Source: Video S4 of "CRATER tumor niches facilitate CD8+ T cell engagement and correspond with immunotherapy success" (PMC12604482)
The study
The authors image melanomas that arise within living zebrafish, using fluorescent reporters and a water-flow system that keeps the anaesthetised, intubated fish alive under the microscope for many hours. They ask where and how CD8+ T cells meet tumour cells, with and without immune-stimulating treatment.

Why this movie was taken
It looks at a tumour in a Tg(cd8a:EGFP; mpeg:BFP) fish after 24 h with the TGF-β inhibitor SB431542. Red is mitfa:mCherry (melanoma cells), green is cd8a:EGFP (CD8+ T cells, and also a population of large dendritic-shaped myeloid cells), cyan is mpeg (myeloid cells, labelled macrophages in the frame). A cell can carry both green and cyan. The site is at a scale edge; the dashed outline in the first frame surrounds a dark gap in the red signal. Single panel, 3D stacks with 2 µm spacing, taken about every 6–8 min according to the general methods. The printed clock runs from 0 to about 20 h 47 min. Scale bar 30 µm. The match to Video S4 is inferred from the labels and file order.

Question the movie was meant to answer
How do CD8+ cells, mpeg+ cells and melanoma cells behave towards one another over many hours after TGF-β inhibition?

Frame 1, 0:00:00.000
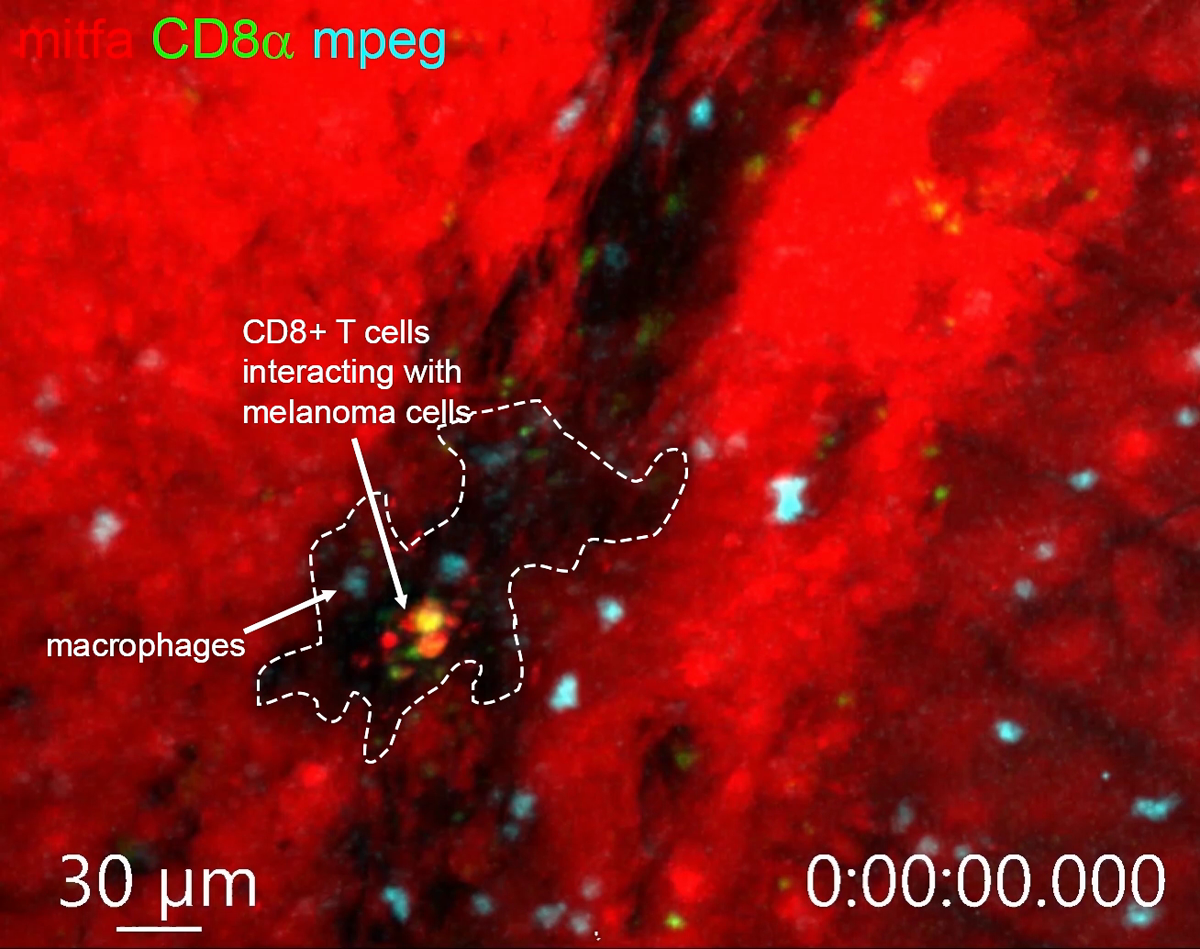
This melanoma has grown as a dense sheet of mitfa+ cells in zebrafish skin, and immune cells live in and around it. CD8+ T cells normally crawl through tissue, stop where they recognise antigen through the T-cell receptor, and can kill the presenting cell. Mpeg+ myeloid cells engulf debris and can present antigen. TGF-β commonly restrains T-cell activation and entry into tumours, so 24 h of SB431542, which blocks its type I receptor, should loosen that brake. The movie asks whether the T cells then stay and engage, and what the myeloid cells do nearby.

At the start, immune cells already occupy the tumour unevenly. Small, roughly lymphocyte-sized CD8+ cells dot the melanoma-poor cleft along the scale edge, with fewer lying over dense tumour. In the outlined pocket, CD8 signal overlaps a cluster of rounded mitfa+ bodies about 25 µm across, with mpeg+ cells close by; other mpeg+ cells are scattered through the tumour. The overlap fits T cells pressed against melanoma cells, but cells stacked in depth, or a CD8a+ myeloid cell holding tumour material, could look the same. The pocket may reflect tumour loss or simply scale anatomy. One frame cannot show killing, or what the drug changed.

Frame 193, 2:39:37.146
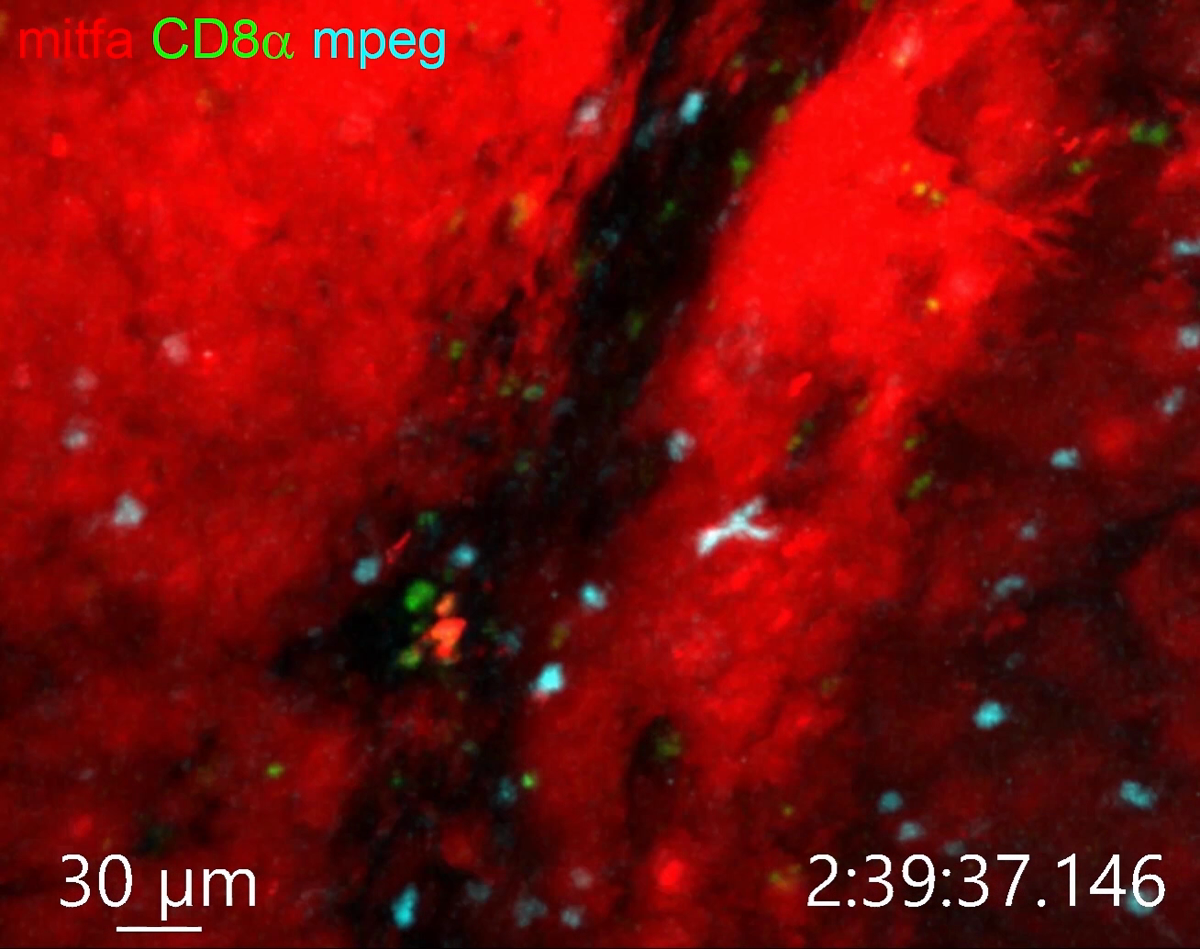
In the pocket, CD8+ cells keep up a prolonged but shifting engagement with the rounded melanoma cluster. CD8 and mitfa signals coincide in one compact body about 11 µm wide until 1:10, when it stands clear of the main mitfa+ body. By 1:20 it is gone, and a mitfa-negative CD8+ cell of similar size lies about 8 µm away and stays; other CD8+ cells still flank the mitfa+ bodies now. The two signals share one outline, so a single CD8a+ cell holding tumour material fits at least as well as two cells pressed together. Its loss within 10 min could mean a T cell parting from a melanoma cell, rupture, or movement in depth. Fewer mitfa+ bodies remain, from killing, dispersal, uptake or movement in depth.

Nearby mpeg+ cells hold their positions around the cluster and do not visibly engulf it. Deeper in the tumour, one large mpeg+ cell behaves differently: it repeatedly reshapes its processes almost in place for two hours, then stretches into a branched form and shifts about 20 µm, probably probing its surroundings through actin-driven protrusion. The bulk tumour persists, so any loss is local.

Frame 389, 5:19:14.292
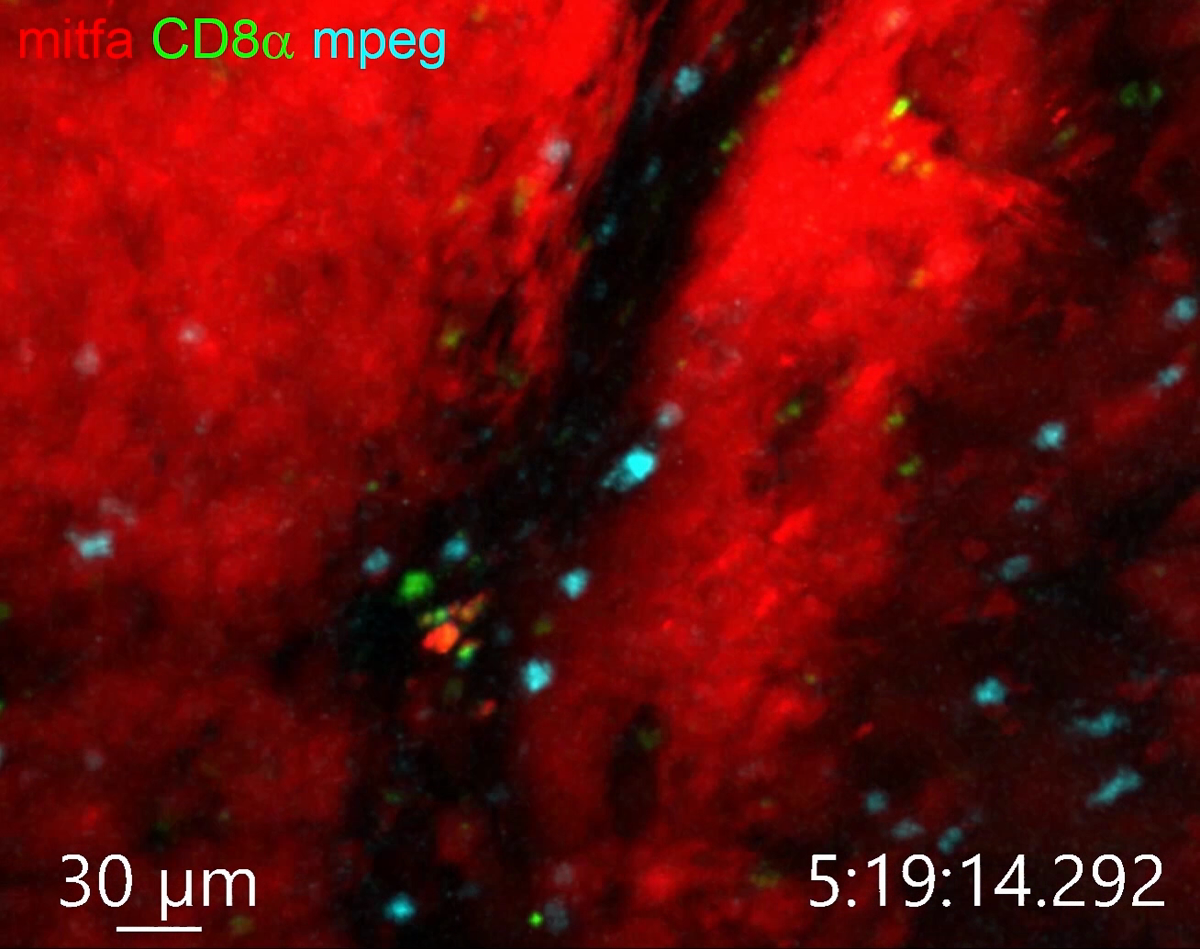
CD8+ cells show two behaviours here, travelling and staying. A bright CD8+ cell comes into view near the tumour's upper margin by about 4 h, covers roughly 30 µm in 20 min, then slows to about 10 µm per half hour beside CD8+ cells that have held their place on dense melanoma. Another, probably one cell, approaches the pocket from below and ends beside the mitfa+ cluster. Slowing fits antigen recognition or a local chemokine cue, but also physical confinement; it does not by itself show killing.

In the pocket, the large CD8+ cell remains beside the cluster, yet the main mitfa+ body survives the whole interval, so prolonged proximity has not meant rapid destruction. Smaller mitfa+ pieces shift around it, and neighbouring mpeg+ cells still show no clear uptake.

The branched mpeg+ cell rounds up, re-extends and moves about 40 µm to the cleft edge, so it is migrating as well as probing. A second mpeg+ signal beside it at 4:49 makes its final identity less certain.

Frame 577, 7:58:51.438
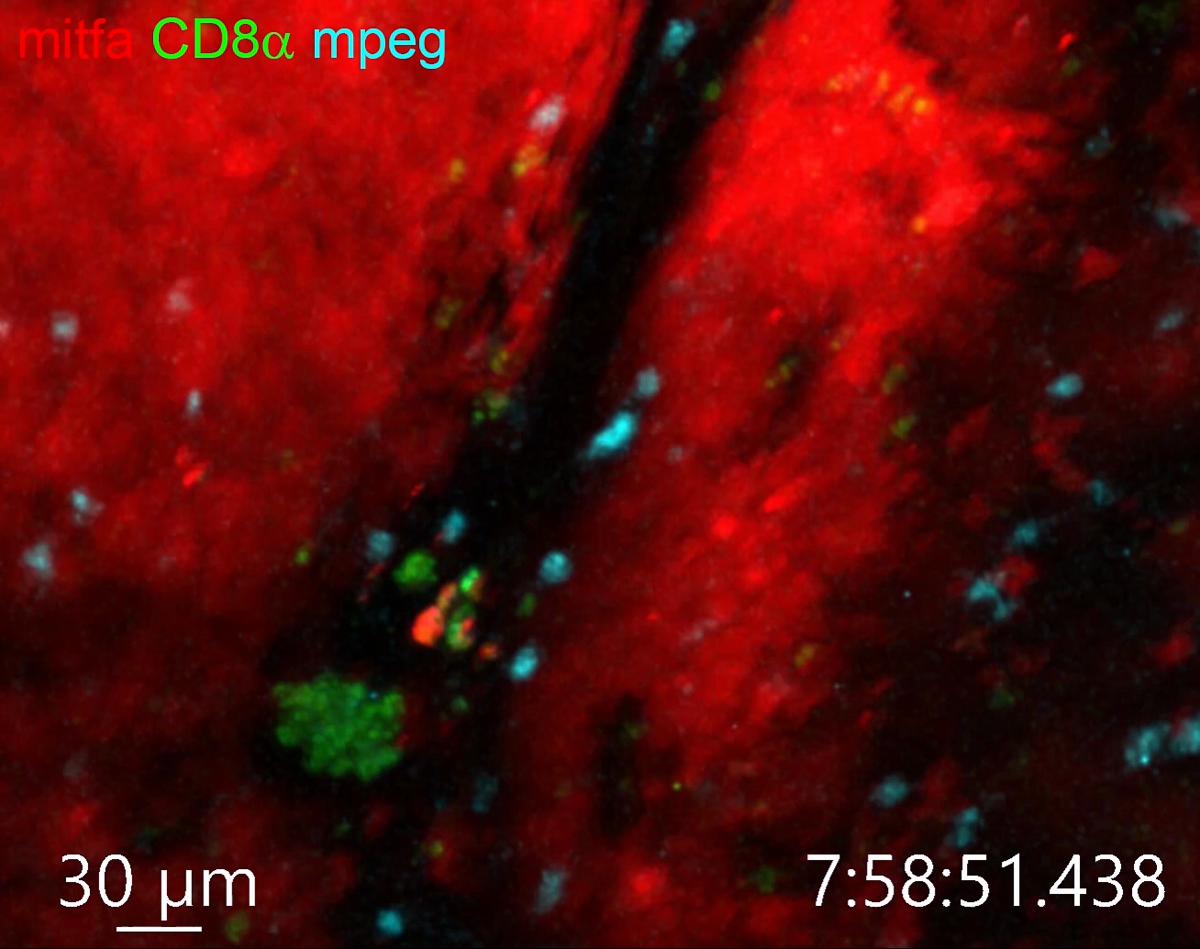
A second kind of CD8+ cell enters the pocket. The authors label it a CD8+ DC. It is absent at 5:29 but complete at 5:39, about 45 µm across and several times wider than the neighbouring CD8+ lymphocyte-sized cells, and it then stays almost in place for over two hours while its lobed margin changes only slightly. Mitfa signal where it lies drops by about three quarters in the same 10 min, while tumour farther off is unchanged. It therefore probably slid in over the tumour and shades it, or pushed tumour aside; in another movie of this study, CD8+ cells ride on the tumour surface with a dark patch travelling beside them. It shows little mpeg signal, so its DC identity rests on the label, its size and the CD8 reporter. Such cells could sample tumour material and present antigen, but no contact or uptake is visible yet; it lies some 20 µm from the melanoma cluster.

In that cluster, CD8+ cells become more closely interleaved with the mitfa+ bodies, yet the main body survives. The mpeg+ cell at the cleft edge stops travelling and only reshapes. Near the upper margin, the bright CD8+ cell leaves the tumour edge after 6:09 and, if the CD8 spot that continues is the same cell, moves about 12 µm into dense tumour by 6:39, so its slowing there was temporary.

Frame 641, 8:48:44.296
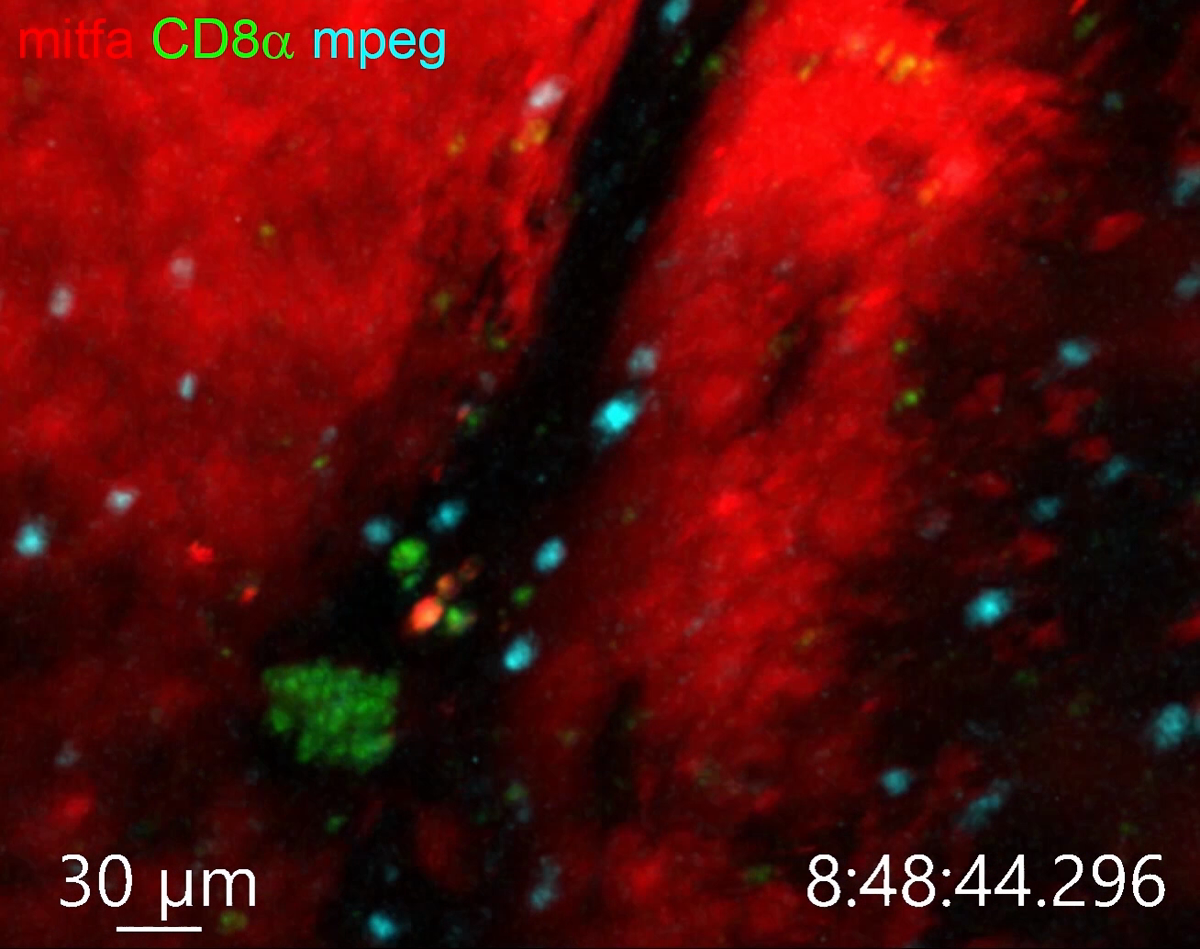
One CD8+ cell leaves the melanoma cluster while others stay, and the main body survives. The small CD8+ body at the cluster's upper side sets off after about 8:28: it lies against the larger CD8+ cell at 8:38, and by 8:48 it sits on that cell's side facing the DC, about 15 µm from where it was. This is probably one T cell crawling around its neighbour. Another CD8+ cell still touches the main mitfa+ body, and the larger one stays about 15 to 20 µm away. Contacts are therefore being exchanged rather than locked in, and the smaller mitfa+ bodies dim without any visible mpeg+ uptake, so death and movement in depth both remain possible.

The CD8+ DC holds its place and still does not reach the cluster, which is probably why its sampling role stays untested here.

In the tumour on the far side of the DC, compact mitfa+ bodies leave their site after about 8:18. One covers roughly 30 µm in half an hour and a second appears nearer the pocket. At about 1 µm/min they could be motile melanoma cells, or debris carried by an unlabelled phagocyte; neither carries obvious mpeg signal. The mpeg+ cell at the cleft edge shortens, extends and shortens again almost in place.

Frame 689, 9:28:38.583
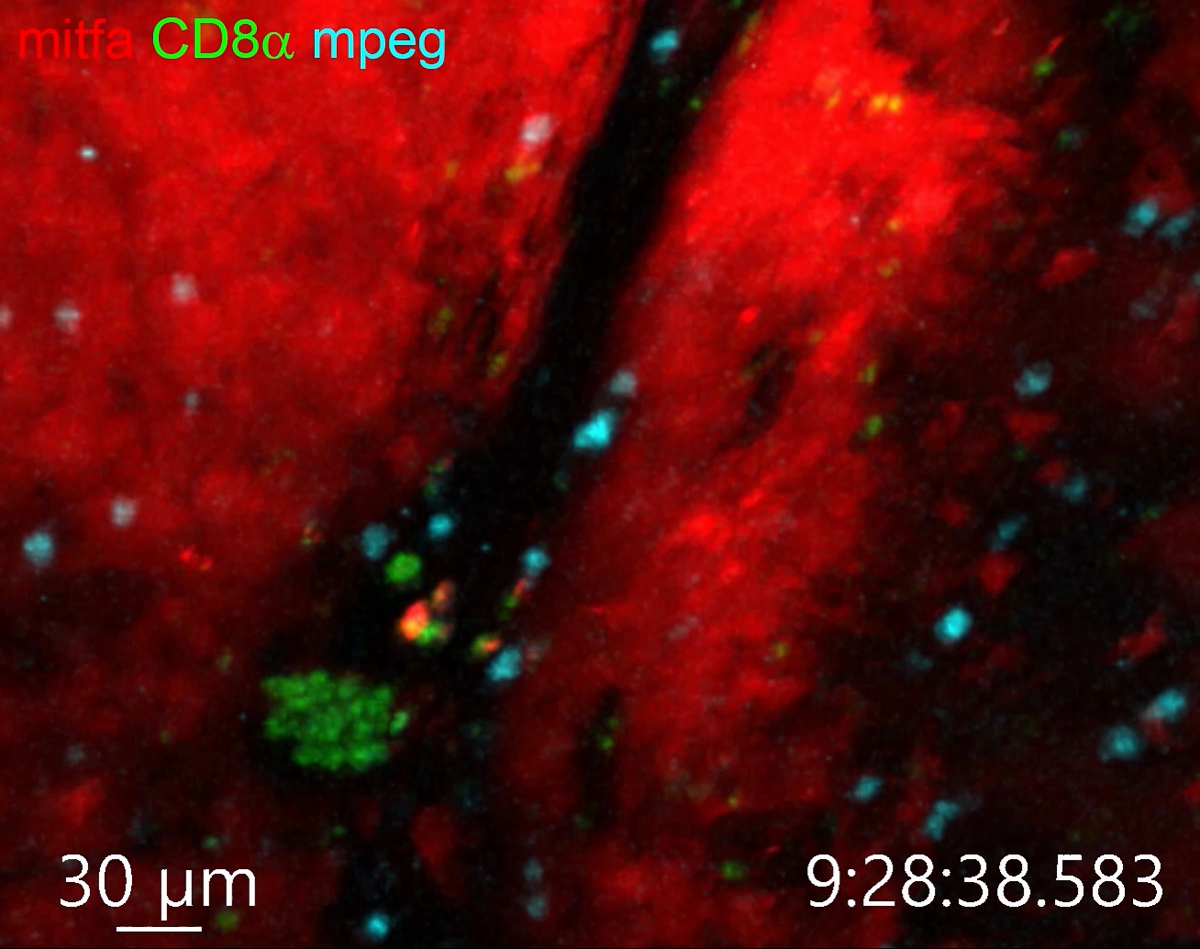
A CD8+ cell now links two partners in the pocket, the melanoma cluster and the CD8+ DC. The small CD8+ body, about 6 µm across, that was leaving the cluster lies between them at 8:58, some 10 µm from the DC at 9:08, and on the DC's flank at 9:18 and 9:28. Measured against the DC, it moves about 20 µm, pauses, then covers about 25 µm in ten minutes and stops, as a T cell scanning a DC might. The stepwise path makes a DC protrusion unlikely, although identity rests on 10-min steps. The DC itself barely reshapes.

At the cluster, CD8 signal again overlaps the main mitfa+ body, which survives. On the pocket's other side, small mitfa+ bodies now lie against CD8+ cells and beside mpeg+ cells, without clear uptake. They may be fragments shed by the cluster, but their origin is not traced.

Most immune cells only shift with the tissue, which slides about 15 µm per ten minutes as one piece and returns by 9:28. The CD8+ pair at the tumour's outer margin keeps its place relative to its neighbours, so it is staying rather than migrating. The mitfa+ bodies across from the DC shrink and look split by 9:28, which could be a change of shape or depth as well as break-up.

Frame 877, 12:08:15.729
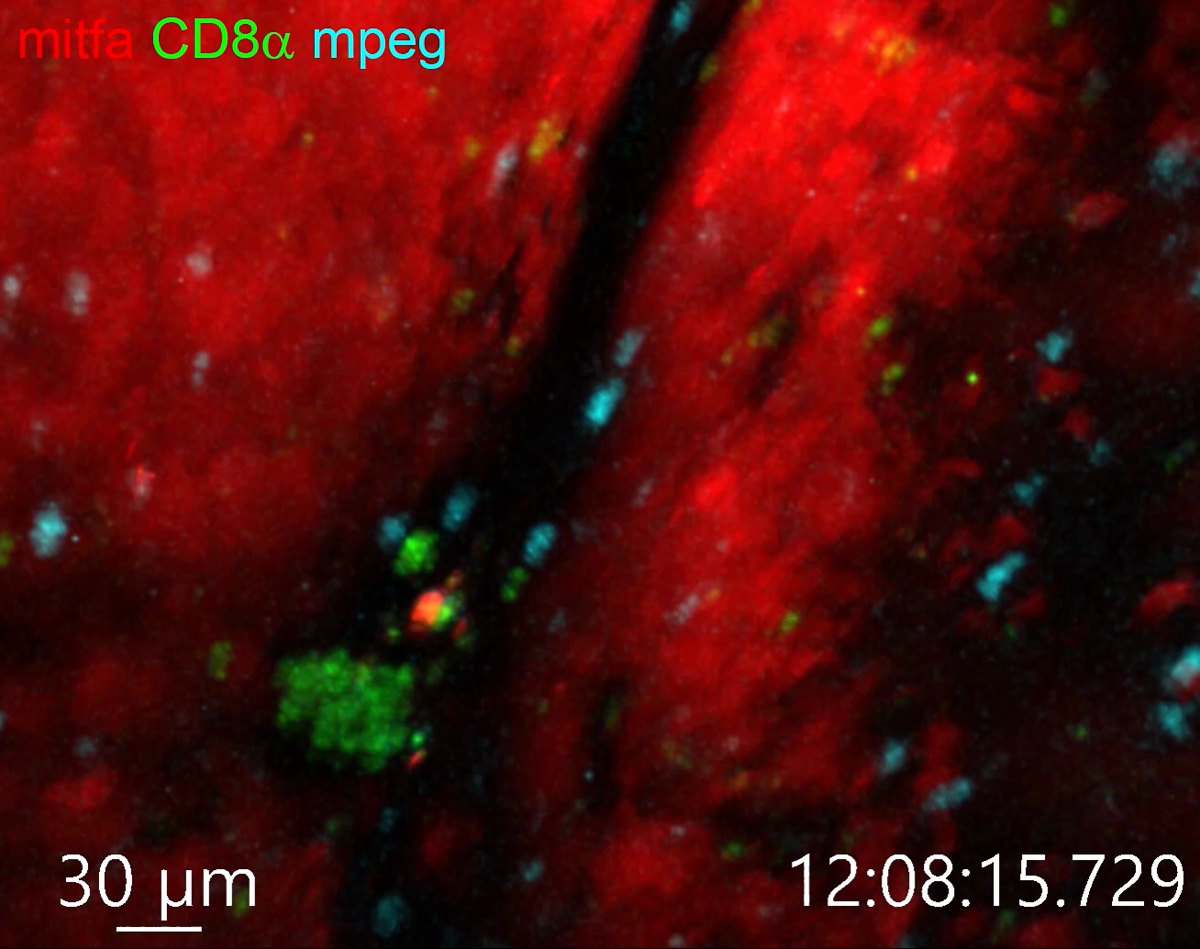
Tumour material now reaches the CD8+ DC. The small CD8+ cell stays on the DC's flank until 10:38. At 10:58 a strand carrying both CD8 and mitfa signal stretches from the main melanoma body almost to the DC, and by 11:08 a small piece lies free near the DC's upper edge. The DC otherwise holds its place, with a short projection toward the cluster from about 11:18 to 11:58. A second mitfa+ fragment sits at the DC's lower rim beside a small CD8+ spot from about 11:00 to 11:58, then lies several µm off it at 12:08. These are the first plausible chances for the DC to sample antigen, but uptake is not shown and overlap in depth remains possible.

The main mitfa+ body survives another 2 h 40 min with a CD8+ cell still overlapping or touching it, so contact is durable without evident killing. Across the pocket, a mitfa+ fragment overlaps an mpeg+ cell at 10:28, but at 10:38 a fragment lies free beside the cell and none remains inside its outline. The cell stretches and dims by 10:48, and both are gone from there by 11:18. It may have carried material off, or all moved out of depth.

Elsewhere, the CD8+ pair at the tumour margin and the cleft-edge mpeg+ cells mostly drift with the tissue, so they remain resident.

